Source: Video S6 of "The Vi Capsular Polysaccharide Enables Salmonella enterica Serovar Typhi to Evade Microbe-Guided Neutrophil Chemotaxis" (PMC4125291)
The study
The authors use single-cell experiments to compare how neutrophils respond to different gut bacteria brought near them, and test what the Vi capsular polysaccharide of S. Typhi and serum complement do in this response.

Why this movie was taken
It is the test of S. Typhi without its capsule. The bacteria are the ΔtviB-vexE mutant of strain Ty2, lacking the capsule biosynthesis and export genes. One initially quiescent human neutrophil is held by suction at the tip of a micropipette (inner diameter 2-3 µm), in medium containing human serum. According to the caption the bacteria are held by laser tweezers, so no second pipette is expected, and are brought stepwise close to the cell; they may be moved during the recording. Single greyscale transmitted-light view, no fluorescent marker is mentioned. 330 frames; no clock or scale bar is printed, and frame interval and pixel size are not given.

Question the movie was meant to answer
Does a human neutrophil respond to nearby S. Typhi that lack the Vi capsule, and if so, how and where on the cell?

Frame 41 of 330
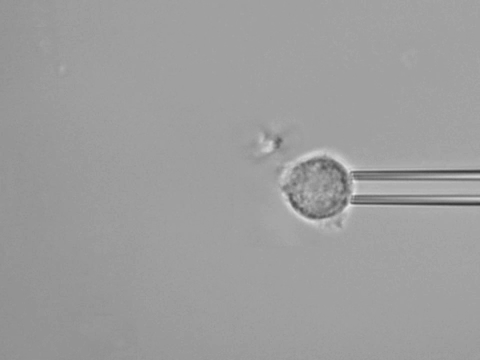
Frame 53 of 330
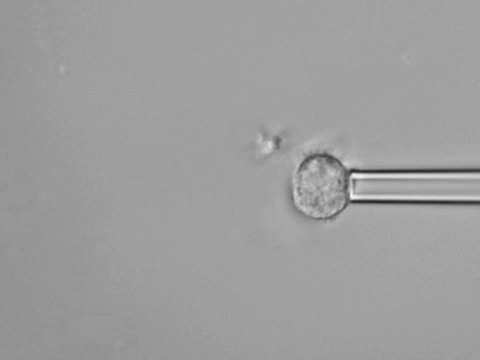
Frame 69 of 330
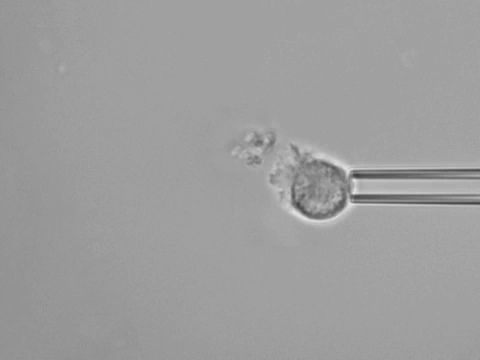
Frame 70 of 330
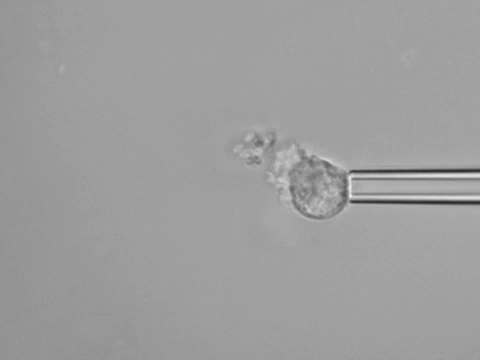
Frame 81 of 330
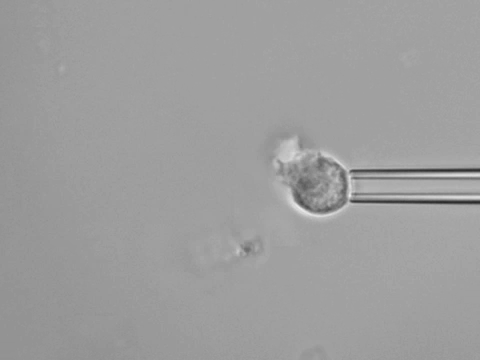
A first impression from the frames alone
Steering errors often lean toward the free end, away from the pipette. Seen: many aiming errors share a direction. The pseudopod tip points toward the free end rather than the clump at 29-41. The broad front shifts to the free end while the clump is still (151-156), and the pseudopod overshoots that way by 172. The front leaves the clump for the free end by 264, and the lobes tilt that way at 301 and 316-320. At 245 the body lies almost along the pipette axis although the bacteria sit beside the pipette. Counterexamples are the protrusions near the pipette at 41-48, 189 and 330. Inference: the suction site may act as an imposed rear (contractile cortex, membrane under tension), so front direction would be a compromise between attractant and a mechanical axis. The pipette could also distort the attractant field. My notes treated these errors as random wandering or competing actin sites.

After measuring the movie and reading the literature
Neutrophil aiming errors mostly lag, not pipette steering
In one neutrophil held on a pipette, fronts that miss the bacteria usually point away from the pipette, but most of the large misses follow moves of the target, and with the target still and easily reached no dependable lean was found.

A neutrophil held by suction faces a laser-held clump of bacteria that the operator moves from flank to flank. The first reader noticed that aiming errors lean toward the free end and proposed that the suction site acts as a mechanical rear.

What could not be tested comes first. Suction pressure is not varied in this movie, the attractant field was not modelled, and the unresponsive control, Video S3, could not be segmented well enough to serve as a baseline.

The lean is in the pixels. Errors above 15 degrees fall on the free-end side in 189 of 330 frames and on the pipette side in 70. Most of the large ones belong to particular moments. In 125 frames around relocations the ratio is 98 to 23. In 75 frames with the clump on the pipette side it is 52 to 15, but there the pipette leaves little room for the opposite error and the interval for the mean includes zero. In the remaining 130 frames, with the clump still and within reach, it is 39 to 32 by one measure and 51 to 41 by the other, with means near zero.

That last result is not secure for small leans. Moving the reference point 10 pixels further from the pipette makes it 20 to 52, and measuring from the pipette mouth makes it 67 to 0. I use the centre of the rounded cell, and regard the mouth as biased because the whole body lies to one side of it, but a lean below about 15 degrees can be neither shown nor excluded.

Relocations toward the free end separate memory from an axis. All three measured (two here, one in Video S2) gave errors toward the pipette, on the old side. Other evidence goes the other way. Across four movies a lean of 4 to 10 degrees remains after the front first reaches the clump, positive in 13 of 18 or 12 of 19 epochs. A drift fit finds an axis pull and no clear clump pull. At 233-249 the front turns away from the clump and past its old side, and at 281-324 fronts form near the clump and sweep freeward. Straightening of a tethered, retracting cell, a self-limiting front or an imposed rear could each do this; the movie cannot separate them.

The source paper reports quick responses to relocation and measures length, not angle. The same assay is known to show retraction and re-formation after relocation, and front memory is established.

The lean is therefore partly confirmed for this one cell, and steering by the pipette is not needed for most of it. A clean test would hold a clump still at mirrored angles near 60 degrees, approached alternately from each side, at several suction pressures.

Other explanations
1. Suction site as imposed rear, front direction a compromise (about 15% as a measurable contributor). For: 233-249, 250-262, 281-324; axis pull 6.7 deg per 5 frames, interval 1.9-12.1, in a drift fit, while the clump pull there was not distinguishable from zero (4.6, interval -5.3 to 13.6); pooled lean in a check. That fit favours the axis, but any front bounded by a pipette reverts to the middle. Three of the four panels of Fig. S3B (205, 497, 1158 s) look freeward by eye, one pipetteward (one cell, probably that of S8). Against: 39:32 with a reachable still clump; 3 of 3 pipetteward relocation errors; fronts do form at 100-140 deg (main 46-52, 250-251, 281-286; S2 about 405-420).
2. Passive straightening of a tethered cell as it retracts (about 25% contributor at 233-249): fits the body along the axis at 245; no force data.
3. Wandering or competing fronts (about 60% contributor): both-sided errors within 10-62 and between epochs 63-79, 139-178 and 204-231.
4. Pipette distorts the C5a field (about 5% as main cause): not tested.
5. Reference-point or mask artefact (about 25% that it makes or hides a lean below 15 deg): a check shows it is able to.

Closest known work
PMC5445147 (opened by passages), nearest: the same pipette-held human neutrophil assay; after a wide-arc relocation the old pseudopod retracts within seconds and a new one forms toward the target; with slow relocation it follows; lag about 60 s on average and very variable. Left over here: only the signed error relative to the pipette axis, and the freeward sweeps with a clump behind the mouth.
PMC8595366 (opened by passages): polarised HL60 cells resist reversal and tend to U-turn; front memory, no pipette.
PMC10553818 (opened by passages): HL-60 cells turn continuously toward side stimuli, slower from the back; local Rac inhibition destabilises fronts; no pipette.
PMC4900667 (abstract only): membrane tension limits secondary fronts; relevant to the imposed-rear idea.
One search for suction imposing a rear returned no such report.

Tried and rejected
Mask clipped at x=350: fakes a freeward lean. Split in a check: pipetteward lag frames left in the reachable class; redone in a check. Pipette-mouth reference (67:0): goes against my reading, set aside as parallax, which is an inference. Drift regression: axis term positive, not decisive. S3 baseline: segmentation leaked onto the pipette and the clump was often missed. Automatic clump positions in S1, S2, S8 jumped to the pipette edge, so hand-set angles were used. S1 122-187: mass +26 and tip -63 disagree, unreliable. The False match at S2 359-375 in a check is a 180 deg wrap (front 84, old clump 100), not a contradiction. A folder for S4 seen in the sandbox was not used.

